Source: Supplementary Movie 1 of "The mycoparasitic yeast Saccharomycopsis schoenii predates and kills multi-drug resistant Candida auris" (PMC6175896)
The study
The authors put the yeast Saccharomycopsis schoenii, whose genus was already known to include species that prey on other yeasts, together with pathogenic Candida species, and follow the encounters by time-lapse and electron microscopy.

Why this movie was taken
It is the time-lapse behind a main figure, a close view of wild-type S. schoenii with Candida auris NCPF8985#20, a multi-drug resistant clinical isolate. Log-phase cells were mixed in equal numbers on an agarose pad of minimal medium lacking methionine, on which S. schoenii alone does not proliferate. The paper calls S. schoenii dimorphic and C. auris ovoid; the cells are not labelled in the frames shown. Top panel: DIC. Bottom panel: Calcofluor White (CW, cyan), which stains chitin-rich cell walls and septa, and propidium iodide (PI, red), which stains nucleic acids of cells with a compromised membrane. Spinning disk confocal, about two images per minute; printed clock 0 to 120 min. Scale bar 4 µm.

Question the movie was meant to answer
What, if anything, happens to the shape, wall staining and membrane integrity of each cell while the two species are together, and when?

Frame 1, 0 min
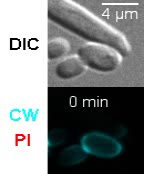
Two yeasts are touching but both still look intact. The long cell is probably *S. schoenii* in its elongated form, and the ovoid cells are probably *C. auris*; shape is my only basis for this, since neither species is labelled. Each yeast cell holds its internal turgor with a wall of glucans, mannoproteins and a little chitin around the plasma membrane. Other *Saccharomycopsis* species are known to kill by pushing a narrow penetration peg through a neighbour's wall and feeding on its contents. *S. schoenii* cannot proliferate alone on this methionine-free medium, so a neighbour could be a source of organic sulfur. The experiment asks whether contact leads to such an attack: Calcofluor White would report wall remodelling, and propidium iodide would report loss of the membrane barrier.

At 0 min the long cell already lies along the flank of the largest ovoid cell, close to its own tip, with no peg visible. That ovoid cell is plump and smooth, and a continuous Calcofluor rim outlines its wall. A smaller ovoid cell abuts its far pole, probably a daughter, and stains more weakly. The long cell hardly stains, so its wall has little dye-accessible chitin or lies partly out of focus. No cell shows propidium iodide, so their membranes still appear to exclude the dye.

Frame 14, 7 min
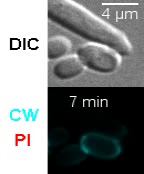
The ovoid cell is still alive by the dye test, since no propidium iodide has entered, but its wall is already changing where the long cell's tip touches it. From about 5 to 6 min a small Calcofluor-bright spot begins to separate from the rest of the rim there, and by 7 min it stands out clearly, roughly one and a half times as bright as the neighbouring flank. The flank beneath it also looks flatter and slightly uneven, while the cell keeps its full size. A turgid wall should bulge evenly, so a local flattening with extra dye binding would fit a penetration peg starting to form, or early loosening of the wall by secreted enzymes. *S. schoenii* pegs are known to be rich in chitin and to bind Calcofluor (PMC11392346), which makes a young peg a good guess, but its shape is not resolved.

Inside the ovoid cell, a rounded compartment, probably the vacuole, varies in outline, partly with focus. Calcofluor elsewhere fades on all the cells together, so bleaching explains the general dimming better than wall loss. The long cell's tip has barely advanced, by about 0.1 µm.

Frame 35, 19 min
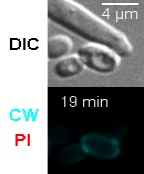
The contact beneath the long cell's tip now looks like an active attack site. The Calcofluor-bright spot that began there by 7 min intensifies, most strongly from about 13 min, and by 16 min it is about twice as bright as the adjoining flank, while the rest of the rim holds or fades, so bleaching cannot explain it. The outline notches beside it. Chitin in a penetration peg is the most likely source, since such pegs bind Calcofluor strongly in *S. schoenii* (PMC11392346); repair chitin from the ovoid cell, or chitin unmasked by enzymes, would look the same here, and no peg shape is resolved.

The ovoid cell's vacuole, as I take the clear compartment to be, becomes sharply defined and is then dented from the side facing the contact: from about 16 min a dark lobe pushes into it there, bending it toward a crescent. Cytoplasm displaced by an invading peg would do this, though the lobe could also be an organelle. A second clear compartment appears at the pole next to the smaller cell. In *Saccharomyces cerevisiae* prey, contact with *S. schoenii* is followed first by vacuolation and then by shrinkage (PMC6508603), so this may be the early phase of dying; the cell is not yet clearly smaller.

Propidium iodide remains excluded. The smaller ovoid cell also gains a compartment, from about 9 to 10 min, without touching the long cell, so nutrient stress or focus may contribute. The long cell's tip stays in place, so any penetration is not driven by visible overall elongation.

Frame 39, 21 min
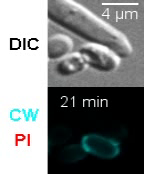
The ovoid cell collapses, probably because it is abruptly losing turgor. Its outlined area had changed little for 19 min, then falls by about 15% and its width by about 10% in these 2 min. At the same time the large clear compartment, already dented from the contact side, narrows to a crescent by 20 min and to a thin, branched wedge by 21 min, with dark cytoplasm filling the space. Leakage at the attack site would cause both changes together, as would withdrawal of contents by the attacker; a focus change cannot easily account for a real shrinkage seen in both the wall stain and the transmitted-light outline. The same order, vacuolation and then shrinkage, is known from other *S. schoenii* prey (PMC6508603).

The ovoid cell's Calcofluor rim brightens all round, most at the pole facing the smaller cell, while the neighbours stay dim. Contraction alone would pack the same chitin into less area, yet the total signal also rises by about a quarter, so the slackened wall probably admits more dye or more of it has come into the plane of focus; 2 min seems short for extensive new synthesis. Propidium iodide remains absent, so collapse precedes any detectable entry of that dye.

The smaller ovoid cell starts to respond within the same minutes: its far pole draws about 0.2 µm toward its partner and its contents become more uneven. It may be pulled by the shrinkage or be losing volume itself. The long cell's tip stays put.

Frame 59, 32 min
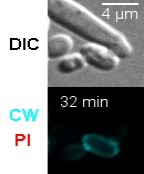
The large ovoid cell has probably lost its vacuole as a working compartment. The last clear wedge disappears between about 21 and 23 min, leaving dark, granular contents that slowly coarsen but form no new rounded compartment through 32 min. If the vacuole ruptured, its acid and hydrolases would mix with the cytoplasm and could help kill the cell. Its rapid shrinkage ends by about 22 min and only creeps on afterwards. The flank beneath the long cell's tip sinks further from about 26 min, and the bright contact patch moves inward with it, as expected if turgor no longer supports the wall there.

The smaller ovoid cell follows its partner within a minute or two: its body narrows by about 10 to 15% between 21 and 25 min, its Calcofluor stain brightens by about a quarter, and its clear compartment shrinks. It has no visible contact with the long cell, so damage may spread through an incompletely closed mother-daughter junction. In *Saccharomyces cerevisiae*, killing a mother cell also killed its connected daughter, even after mitosis (PMC11392346); independent stress remains possible.

Calcofluor still outlines the larger cell, so its wall outlasts its internal order. Propidium iodide stays out until near the end of this interval, when a barely detectable signal begins in the smaller cell at about 30 to 32 min. The collapse therefore comes before measurable dye entry in both cells. The long cell's tip keeps its shape and position.

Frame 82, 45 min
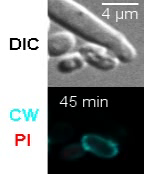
The smaller ovoid cell is now losing its membrane barrier: the barely detectable propidium iodide signal of 30 to 32 min climbs steadily, is visible by about 36 to 39 min and has roughly tripled by 45 min, spread evenly through the body. The larger cell, the one under attack, shows only a trace that also creeps up, strongest in the half nearer its partner. Its breach may be plugged, or its nucleic acids may already be degraded or removed; the signal is too weak to choose. The smaller cell still has no visible contact with the long cell, which keeps spread through the shared junction plausible but unproven.

The larger cell keeps emptying or condensing. Its contents separate into clumps with clear gaps, and the cleft under the long cell's tip widens. Its Calcofluor wall still encloses it, slack and uneven, with the contact patch persisting.

The long cell, whose tip had stayed put, starts to extend rather abruptly at about 32 to 33 min and gains roughly 0.6 µm by 45 min. In *S. schoenii* attacking *Saccharomyces cerevisiae*, tip growth halts while a peg is at work and resumes once the prey is dead (PMC11392346); a pause through the collapse followed by renewed growth fits that pattern. Nutrients from the prey could fuel it, though uptake is not shown. The rounded neighbour has also been enlarging since the start and stops at about this time, so growth on the pad is not confined to the attacker.

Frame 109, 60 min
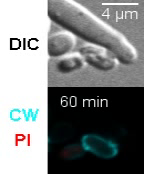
The smaller ovoid cell keeps losing its membrane barrier, since its propidium iodide signal rises steadily through the whole interval and nearly doubles by 60 min. The signal becomes somewhat stronger toward the pole away from its partner. Propidium iodide marks where nucleic acids lie, so this could be the nucleus and does not locate the breach. The slow, even rise fits a small leak or gradual permeabilisation better than sudden lysis, and the cell's shape barely changes.

The larger cell is now a slowly collapsing remnant. Its dark contents thin along the flank facing the long cell and the surface there looks more creased, probably from draining or continued digestion, though focus varies. Its Calcofluor outline and contact patch hardly change, so the chitin-bearing wall is not being dismantled at a visible rate. Its own propidium iodide stays at the edge of detection: the trace is highest at about 50 to 57 min and a little lower by 60 min. Dye may thus have entered a cell with few intact nucleic acids left to bind it, but the signal is too faint to be sure.

The long cell's tip advances only about 0.1 to 0.2 µm, far less than before, so the earlier spurt has not become sustained growth. No peg is resolved.

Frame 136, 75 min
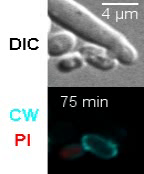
The smaller ovoid cell is becoming steadily more permeable. Its propidium iodide signal, strongest at the pole away from its partner at 60 min, strengthens and by 75 min extends along most of the cell body. More dye is probably reaching RNA in the cytoplasm as well as DNA, though nuclear breakdown could also spread the signal. The cell's shape hardly changes, so its wall still supports it.

The larger cell looks inert. Its clumped contents seem to alter mainly with small focus shifts, its Calcofluor wall and contact patch persist, and propidium iodide stays at trace level. Most of the visible internal destruction therefore came early, and the wall remains as a husk.

The long cell's tip barely advances, but a rounded internal contour becomes clearer just behind it by 75 min. This could be a vacuole enlarging as the cell processes nutrients, but focus may contribute, and uptake from the prey is not shown.

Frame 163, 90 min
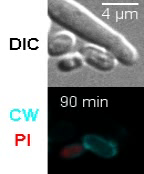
The smaller ovoid cell is the only member of the prey pair still changing measurably, and its membrane barrier goes on failing. Its propidium iodide signal gains about another third at much the same pace as over the previous half hour, and by 85 to 90 min fills most of the body, including the end nearest its partner. There is no sign of levelling off, as there would be if the dye were approaching equilibrium through an already open membrane; permeability is probably still increasing, or more RNA and DNA is becoming accessible, while the wall keeps the cell's outline.

The larger cell remains an inert husk, with propidium iodide at trace level despite its ruined interior. That continues to fit nucleic acids that are degraded, removed or inaccessible. Its Calcofluor rim looks softer and its contents smoother at 90 min, but a similar look comes and goes at 82 min, so this is focus rather than wall digestion.

The long cell's tip does not advance, so any food gained is not yet supporting visible growth here. The rounded contour behind the tip also disappears with these focus shifts, which weakens my earlier suggestion of an enlarging vacuole.

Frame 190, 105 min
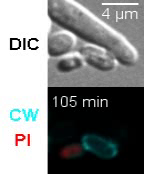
The smaller ovoid cell is still becoming more permeable. Its propidium iodide signal rises by roughly another third, somewhat faster than in the preceding quarter hour, and is only slightly stronger at the pole away from its partner. Its membrane is therefore probably still deteriorating, or more of its nucleic acid is being exposed, although the visible collapse of both cells ended long ago. The larger cell stays a husk: its Calcofluor rim and contact patch persist, propidium iodide remains at trace level, and the pale gap between its clumped contents and the contact flank comes and goes with focus.

The rounded neighbour is informative by contrast. It lies close to the long cell's flank, yet keeps its full outline and excludes propidium iodide, which argues against dye, light or medium alone killing every cell here. A clear rounded compartment, probably its vacuole, shows inside it most distinctly at about 97 to 103 min and fades by 105 min; a living cell could remodel its vacuole this way, though focus may contribute. Its species is unknown, so it may be spared because it is not prey or because no attack site formed on it.

The long cell also excludes the dye and keeps its shape, but its tip does not advance. Small granules show along its body, which may be stored material or organelles; they do not show feeding.

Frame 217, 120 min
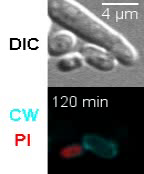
The smaller ovoid cell is still becoming more permeable two hours in. Its propidium iodide signal climbs by nearly half again, faster than in any earlier interval and without levelling off, and by 120 min fills nearly the whole body. The membrane is probably still deteriorating, or more nucleic acid is becoming accessible, while the wall holds the cell's shape.

The larger cell stays a collapsed husk with only trace propidium iodide, no higher than an hour ago. Its Calcofluor rim dims and blurs, including at the contact patch, but the signal across its interior hardly drops, so softer focus, with some bleaching, explains this better than wall digestion.

The long cell and the rounded neighbour still exclude propidium iodide. Rounded compartments, probably vacuoles, show inside the long cell at 120 min, and a small dark body appears in the neighbour; similar contours came and went with focus before. The long cell's tip does not advance, so the movie supports contact-associated killing, probably through a chitin-rich peg at the bright contact patch, with penetration and feeding still unproven here.

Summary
A predatory yeast must breach its neighbour's wall to reach what is inside. Here the long cell, probably *S. schoenii*, appears to kill a touching ovoid cell, probably *C. auris*; both identities rest on shape. The ovoid cell starts plump, with a smooth Calcofluor rim. From 5 to 7 min a Calcofluor-bright spot forms on the flattened flank under the long cell's tip, and by 16 min it is about twice as bright as the wall beside it. The probable vacuole is then dented from that side, and between 19 and 22 min it collapses while the cell loses about 17% of its outlined area, as expected if turgor fails. By 45 min its contents are clumped inside a sunken wall, which persists as a husk. The smaller attached cell, probably its daughter, shrinks at 21 to 25 min and takes up propidium iodide from about 30 to 32 min, increasingly until 120 min. The long cell stays intact; its tip pauses until 32 min, then extends about 0.6 µm by 45 min and little afterwards. A chitin-rich penetration peg, a halt in tip growth during the attack and death of a connected daughter are all known from *S. schoenii* killing *Saccharomyces cerevisiae* (PMC11392346). They would explain this sequence, but penetration and feeding are not resolved here.

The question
The movie answers this partly. The touched ovoid cell changes wall staining at the contact from 5 to 7 min, shrinks abruptly at 19 to 22 min and is clumped and sunken by 45 min, yet shows at most trace propidium iodide even at 120 min. Its smaller partner shrinks a minute or two later and clearly loses membrane integrity: its signal is first measurable at about 30 to 32 min, faint at 45 min, obvious at 90 min and still climbing at 120 min. The long cell hardly stains and excludes propidium iodide; the rounded neighbour also excludes it and enlarges somewhat, mostly before 40 min. Timing is clear, but cause is less so: this is one encounter, without a prey-only control, and species, peg and nutrient transfer are unconfirmed. Another movie of the study helps: three ovoid cells touching long cells collapse there too, while others in the same field stay plump and some bud, so the dyes and medium alone are not lethal.

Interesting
The untouched partner, not the attacked cell, gains strong propidium iodide. I am confident of the difference, but not of the cause. Damage may spread through an open bud neck, while the attacked cell's nucleic acids may be degraded; its own trace is highest at 50 to 57 min and then declines. In the study's second movie, attacked cells show only compact spots of dye, from about 80 min, and in one the spot fades again. Spread to a partner is not inevitable, since in the third movie a cell adjoining an attacked one goes on budding. Tagging prey histones and cytosol, and comparing joined with separated pairs, would test both ideas.

Collapse precedes detectable dye entry, by about 10 min. The order is fairly sure, although calling the compartment a vacuole is a guess. Prey of *S. schoenii* are known to vacuolate before they shrink (PMC6508603). Vacuole failure may drive death, or merely follow turgor loss. A vacuolar membrane marker, a pH sensor and prey lacking vacuolar proteases would distinguish these.

A Calcofluor patch forms at the contact more than 10 min before that collapse. I am fairly sure it is local, since the rest of the rim holds or fades. Peg chitin is the likeliest source, because pegs stain this way in other encounters, but prey repair or unmasked chitin would look alike. Fluorescent chitin synthases in each species, with electron microscopy of the same contact, could show its origin and whether blocking it changes survival.

